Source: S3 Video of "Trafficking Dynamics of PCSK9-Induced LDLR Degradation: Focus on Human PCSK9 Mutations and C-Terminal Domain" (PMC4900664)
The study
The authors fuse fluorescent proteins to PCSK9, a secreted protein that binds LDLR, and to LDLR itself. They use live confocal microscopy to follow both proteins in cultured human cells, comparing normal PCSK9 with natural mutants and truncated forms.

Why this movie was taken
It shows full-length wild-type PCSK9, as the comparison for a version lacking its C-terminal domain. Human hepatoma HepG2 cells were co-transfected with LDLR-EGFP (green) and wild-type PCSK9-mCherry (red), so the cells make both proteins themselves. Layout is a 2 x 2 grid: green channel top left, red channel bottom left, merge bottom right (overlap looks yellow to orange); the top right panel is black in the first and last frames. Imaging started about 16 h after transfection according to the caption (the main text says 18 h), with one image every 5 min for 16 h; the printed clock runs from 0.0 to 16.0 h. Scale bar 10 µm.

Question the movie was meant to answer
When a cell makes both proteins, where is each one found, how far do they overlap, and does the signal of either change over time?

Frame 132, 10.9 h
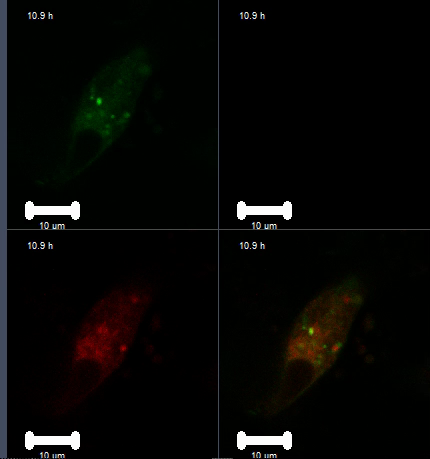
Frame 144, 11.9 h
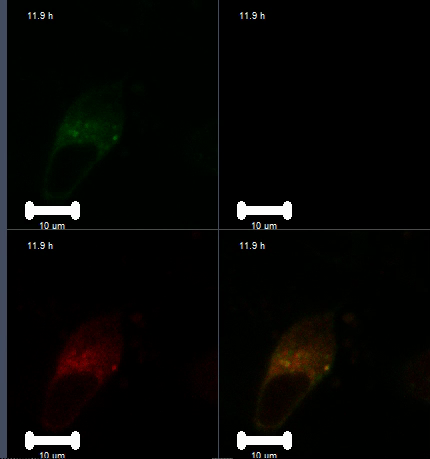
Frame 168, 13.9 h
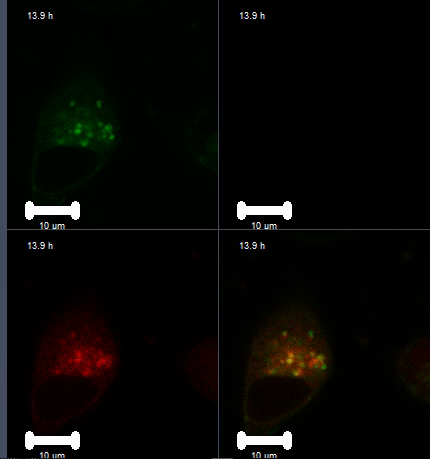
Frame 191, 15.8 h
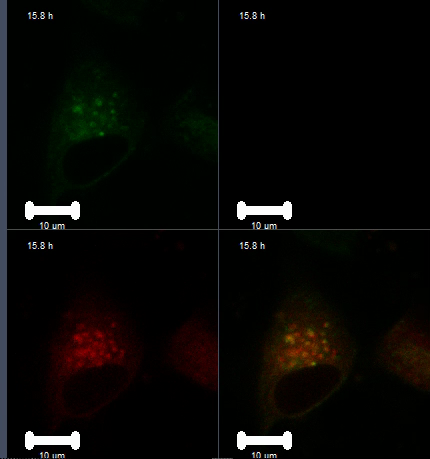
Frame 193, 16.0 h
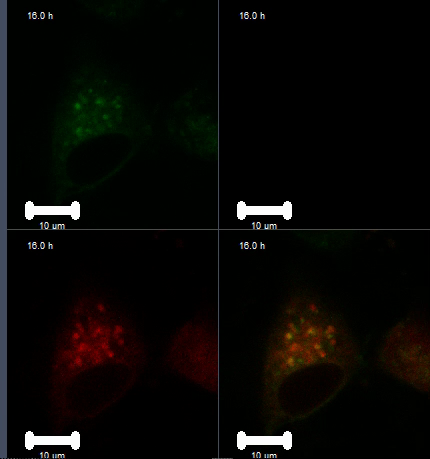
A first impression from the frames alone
PCSK9 changes from a compact patch to many discrete bodies within about an hour, just after the cell tip retracts. Seen: at 12.3 h PCSK9 has a compact, LDLR-poor spot beside the nucleus. By 12.8-13.3 h it occupies many separate bodies, most also LDLR-positive, and this punctate pattern then persists to 16 h. The cell's fine tip process is still present at 11.8 h and its front later rounds in. Inference: this looks more like a change of state than gradual drift. Possible causes are a burst of uptake as membrane is withdrawn, release or fragmentation of a Golgi pool into carriers, or delivery into pre-existing LDLR endosomes. A new optical plane could also reveal the bodies.

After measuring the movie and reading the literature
PCSK9 spots reappear as the cell rounds up
In one cell the number of visible PCSK9 spots doubles within about an hour, but LDL-receptor spots, the cell outline and the nucleus all widen or rise at the same moment and the cell had looked just as spotted two hours earlier, so the single imaged slice probably came to lie in a different part of the cell.

The test that would decide this, a z-stack through the event, does not exist, and no uptake blocker or organelle marker was used. What follows is one event in one cell in one plane.

Seen: PCSK9-mCherry spots double, from 9.4 to 20.6, with half-rise at frame 152 (12.6 h). The share coinciding with LDLR-EGFP spots rises from about 0.3 to 0.55. The cell tip is last seen near 11.8 h and is gone by 12.0 h, so the first reader's order is right.

Three findings remove most of the meaning. The change is not specific to PCSK9: LDLR spots triple, with half-rise at frame 153, as the cell's cross-section recovers by nearly half. Bright-body signal grows about 2.5-fold in both channels, whereas breaking up a Golgi patch would redistribute PCSK9 without adding both proteins. The compact state is a brief trough: the single blob stands out only in frames 146-149 and contains LDLR too. And the bodies are not new: 43 frames between 61 and 139 have at least 20 PCSK9 spots, as late as 10.6 h, after which they were lost as the cell elongated.

A further check supports a change in the slice sampled: the nucleus widens from 28.5 to 38 px over the same hour, and debris beside the cell dims between frames 151 and 155. Both could also come from respreading or moving debris.

Several measurements go against this reading. Spot density rises, so area alone is not enough. At 9-10 h spots rose while area fell. A larger early rounding gave no spot rise, and the 2.5-fold step is the steepest in the movie. Overlap by correlation shows no step, and the neighbouring cell shows no focus jump. I therefore put the plane explanation at about 65%, with real endosome regathering or filling at about 25%. The early rounding counts equally against a general rule that retraction brings spots.

None of 3 other movies shows a clear equivalent, but none uses WT PCSK9 made by the cell.

Fig 5A prints the sparse cell at 12 h and the spotted one at 16 h without comment. Figs 6 and 8 show PCSK9 at the TGN, and Fig 6A in late endosomes, which accounts for both appearances. Tension-triggered endocytosis and adhesion-dependent Golgi dispersal are precedents in other cells. Five searches found no such PCSK9 switch. I score it low.

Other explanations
1. Real regathering or filling of mixed PCSK9/LDLR endosomes, including uptake after retraction (about 25%). For: double-positive spots increase, density rises, the step is unique, and the order fits (1 of 1 event). Against: bodies existed before; spot gain at 9-10 h without comparable tip retraction; early rounding gave none; no surface PCSK9 is visible. Uptake was not tested (no blocker, no antibody, no endosome marker).
2. Fragmentation or release of a Golgi pool (about 7%). For: the frame-147 blob vanishes as bodies appear; WT PCSK9 sits at the TGN in Figs 6 and 8. Against: bright signal rises instead of being conserved; LDLR rises equally; the blob lasts 15-20 min; TGN exit half-time is 75 min. No Golgi marker in this cell.
3. Noise, bleaching or file artefact (about 3%). Against: cytoplasm median steady at 30-32, smooth rise over about 12 frames, no repeated frames.

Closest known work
Nearest: PMC4900664 (source, opened): same cell; PCSK9 at TGN and in endosomes; both end states printed in Fig 5A. Left as new: only the timing of one step in one cell.
PMC3886665 (opened passages): added PCSK9 goes to puncta, then lysosomes over hours in fibroblasts; same kind of bodies, no shape change.
PMC5358338 (opened passages): lowering membrane tension gives a burst of GRAF1/Rab8 endocytosis, maximum at 4 min, in HeLa; precedent for uptake after retraction, but other cargo and much faster.
PMC6127727 (opened passages): loss of adhesion disorganises the trans-Golgi within minutes, reversibly, in fibroblasts; precedent for Golgi dispersal, but needs detachment and no PCSK9 or LDLR.
PMC10187640, PMC10165398: abstract openings only.

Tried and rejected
Nucleus by thresholding or watershed: failed; the watershed area even fell from 2758 to 2128 px between frames 151-154 and 157-165, against my reading. Replaced by ray-cast width, which was stable in frames 141-193 but unreliable in 118-126 (IQR 23-47), so the 10 h episode has no depth check. Largest-patch share of bright red: too noisy to show compact versus scattered. High-pass red-green correlation: about 0.6 both at 147-149 and after, so no step in overlap, unlike spot matching. LDLR-poor share of bright red pixels: 0.20 to 0.11, too variable. Neighbour brightness: steady rise from 14.5 (frame 149) to 39.7 (frame 191), no focus step. Areas differ between calls with threshold; fold changes agree (about 1.45).

